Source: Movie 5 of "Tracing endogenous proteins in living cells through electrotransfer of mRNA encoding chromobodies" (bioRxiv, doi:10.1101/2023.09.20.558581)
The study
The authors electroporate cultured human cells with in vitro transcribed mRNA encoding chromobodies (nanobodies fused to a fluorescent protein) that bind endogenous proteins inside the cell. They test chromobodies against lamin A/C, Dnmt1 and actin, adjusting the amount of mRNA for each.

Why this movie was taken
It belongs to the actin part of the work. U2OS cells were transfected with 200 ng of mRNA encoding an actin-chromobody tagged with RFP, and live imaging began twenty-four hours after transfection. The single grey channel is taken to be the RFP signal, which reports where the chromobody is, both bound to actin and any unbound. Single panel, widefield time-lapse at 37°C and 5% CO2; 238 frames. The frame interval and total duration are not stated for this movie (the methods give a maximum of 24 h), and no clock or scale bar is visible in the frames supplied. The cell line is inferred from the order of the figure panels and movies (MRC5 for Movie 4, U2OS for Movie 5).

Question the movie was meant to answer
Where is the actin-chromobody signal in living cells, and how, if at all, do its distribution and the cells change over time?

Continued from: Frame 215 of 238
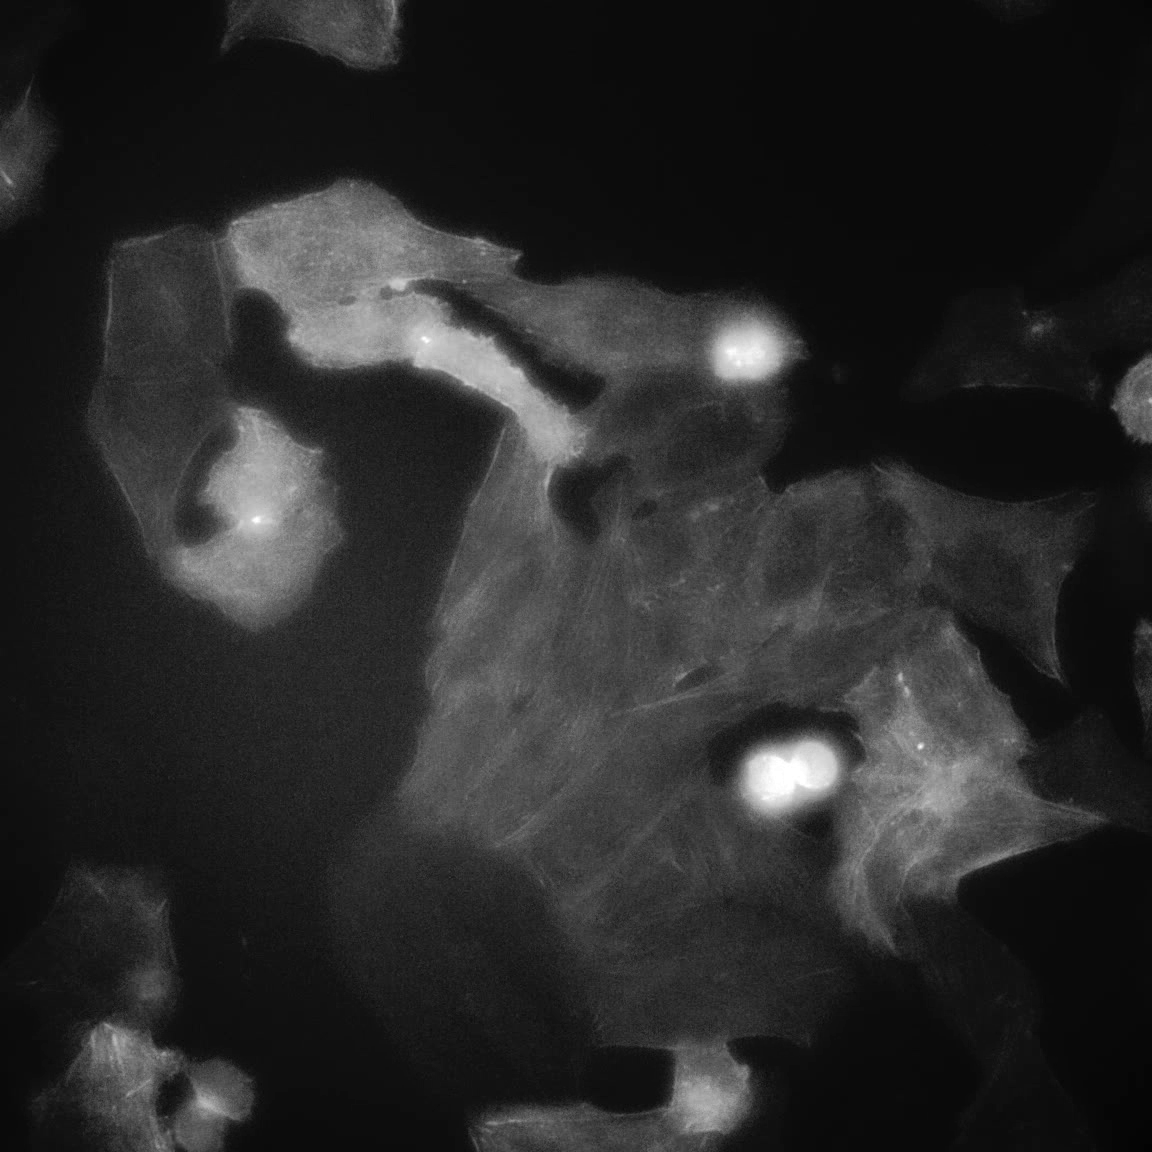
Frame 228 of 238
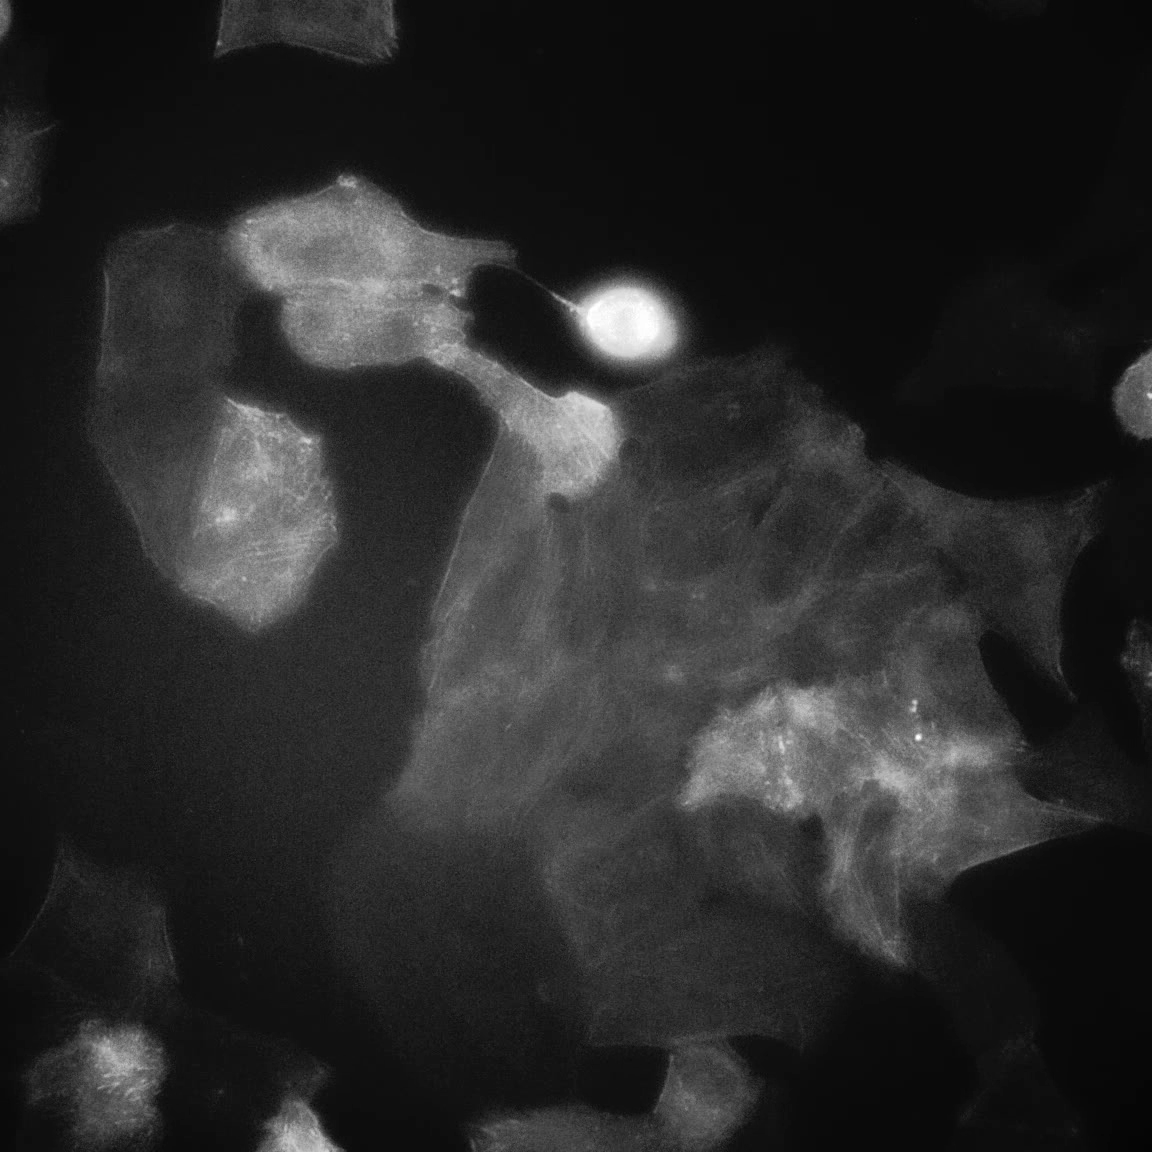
The last cleaving cell in the cluster, the former neighbour of the puncta-bearing cell, completes its exit from mitosis: its two lobes put out ragged, spiky margins by frame 217, and by 219 it is flattening with actin-chromobody still dense at its centre. That signal later resolves into small spots along a line between the probable daughters, as the surrounding gap seals. The isolated pair's bright daughters likewise close their gap against the faint cells, lose most of their focus and regain fine fibres, consistent with interphase actin reassembling.

The lower daughter of the tailed cell crawls onto the central sheet. Its front widens with dense actin while its link to its sister narrows, suggesting traction is drawing them apart.

The flat upper cell then rounds abruptly. At 226 it is brighter around a dark nucleus; by 227 it is a lens-shaped bright body and by 228 it hangs on a thin tether. Mitotic entry is likely, its outcome unseen.

Correction: the shrinking spiky body vanishes as a separate object during this rounding, so it may have been attached to or engulfed by that cell rather than an arrested neighbour.

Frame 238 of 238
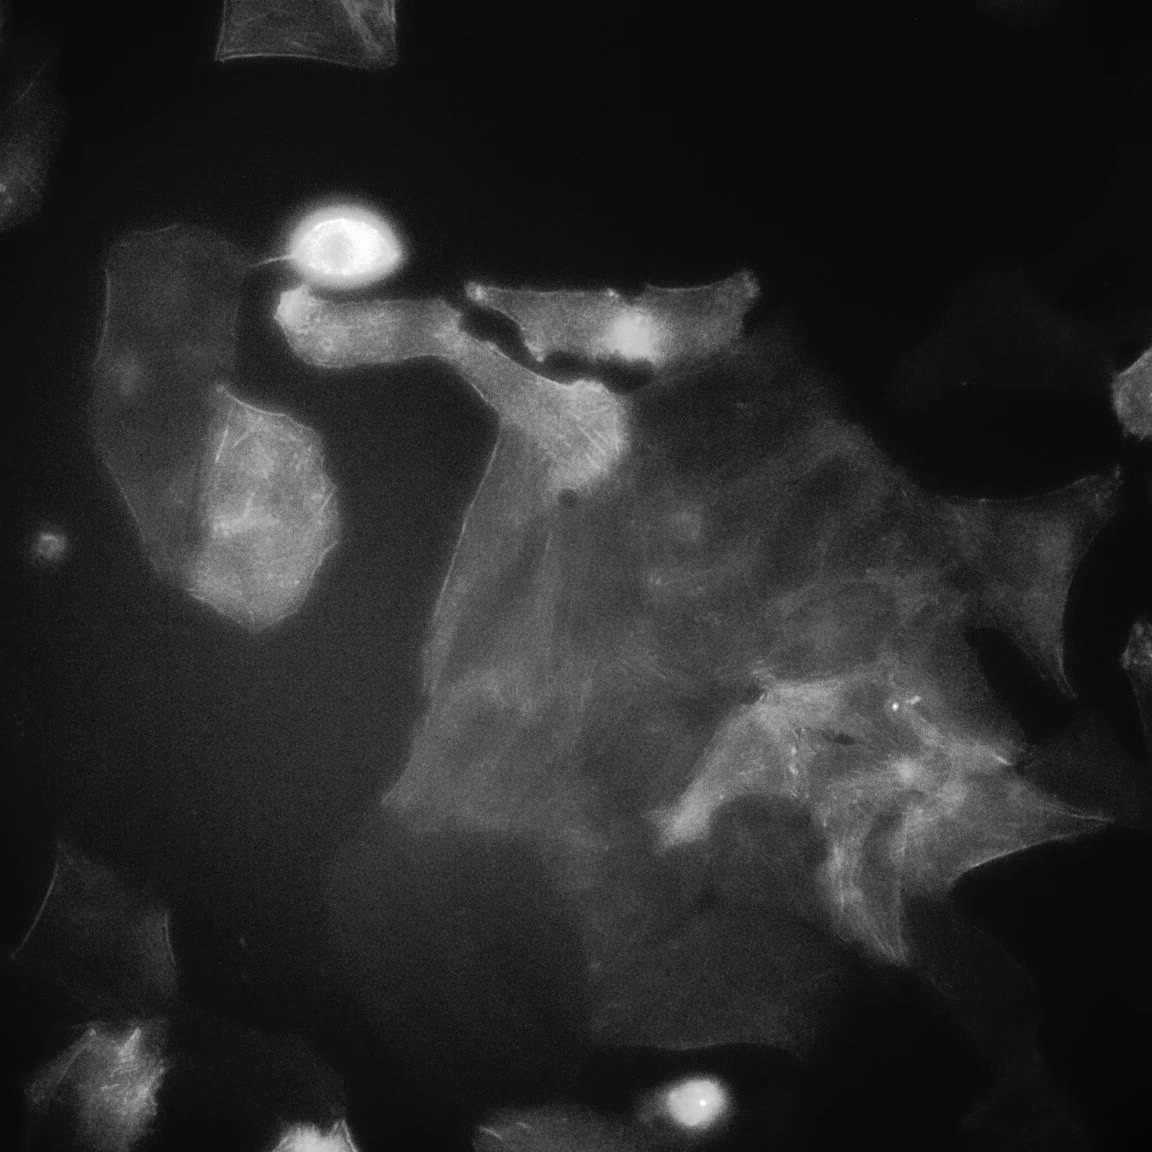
The flat upper cell that rounded last leaves mitosis, as another cell takes its place. It stays rounded until frame 231, is elongated and slightly waisted at 232, and has spiky margins by 233. By 235 it lies flatter around a bright focus, which dims by 238. Cytokinesis with actin around the closing bridge is likely, though no clear two-lobed stage is seen, and the lingering rounded patch could include the spiky body lost earlier.

The cell beside the tailed cell's daughters then brightens around its dark nucleus (235), becomes a lens (236) and a tethered rounded body (238), uncovering the nearer daughter's actin-lined edge. The two daughters stay linked. Mitotic entry is likely, but the movie ends first. The late-spreading product of the giant cell also balls up by 235. Only about 20 frames after it settled, renewed detachment or damage is at least as likely as another mitosis.

Below the divided puncta-bearing cell, the leading daughter of its former neighbour narrows into a finger over the giant cell's spread product, with a line of spots still marking its border with its sister. To the end, the actin-chromobody reports bundles, edges and division foci in cells that keep moving and dividing.

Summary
U2OS cells crawl by building actin at spreading edges and pulling with actomyosin against adhesions. Translated actin-chromobody shows this framework in fibres, edge bundles and spikes, over a diffuse pool that is unbound or on unresolved actin. Times are frame numbers because no clock is shown. From 1 to 62, cells in a loose cluster repeatedly stretch, release a margin, respread and fill gaps left by neighbours, and none round up. Retraction fibres often mark abandoned sites. From 63, divisions join this remodelling: cells lose their spread shape, round, split and flatten, often around an actin-chromobody focus that soon fades. Clear two-lobed examples occur at 68, 70, 105, 113, 119-120, 135, 153, 170, 179, 185, 200, 202-203 and 210-215; other rounding cells are probable divisions. The puncta-bearing cell and the neighbour overlapping it, whose bundles and front reach over the giant cell, divide at 200 and 215. The giant cell splits unequally at 162; one product spreads at once, the other only at about 211, before rounding again. By 238 much of the cluster is a broad sheet, with new rounded cells whose fate is unseen.

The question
The movie partly answers it. Actin-chromobody marks stress fibres, concave edges and spikes (1, 43), dense fronts and bundles (109), the division cleft (69, 203) and bridge foci (156, 186, 213). It redistributes as cells move, divide and respread, and remains detectable to 238. Its amount over time cannot be read from brightness: every frame has nearly the same overall brightness distribution, as if matched to the first. Grain at equal displayed brightness is about four times greater at 238 than at 1, so the underlying signal probably fell, through probe loss, dilution by division or bleaching. Fainter fibres late may partly reflect this. Without an independent actin marker, bound and free probe cannot be separated, and bright spheres partly reflect thickness. Without untransfected controls, continued division shows compatibility, not absence of any effect. Missing timing prevents rates.

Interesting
1. Actin-chromobody gathers between new daughters, then disperses, as in the isolated pair (156-177) and an upper cell (186-190). It could mark actin being cleared before the bridge is cut, a step that in HeLa cells needs the actin-oxidising enzyme MICAL1 (PMC5331220). The pattern is convincing; its molecular identity is not. Co-image tubulin, MICAL1 and ESCRT-III with a second actin probe.

2. Time spent round varies: the faint isolated cell is spherical for two frames (151-152), the giant cell for about 22 (140-161). The giant cell shows two dark ovals just before rounding, so extra chromosomes or centrosomes in a binucleate cell could slow spindle assembly and give its unequal split; confidence is moderate. Label histone H2B and tubulin, measure DNA content, and compare untransfected cells.

3. No cell in view rounds during frames 1-62, yet about 22 do afterwards. Recovery from electroporation or the start of imaging, cell-cycle synchrony, or chance in a small family of cells could explain this. The late bunching (such as 204-211) is no stronger than shuffled times give. Compare mock-electroporated cells across many fields with a cell-cycle reporter.

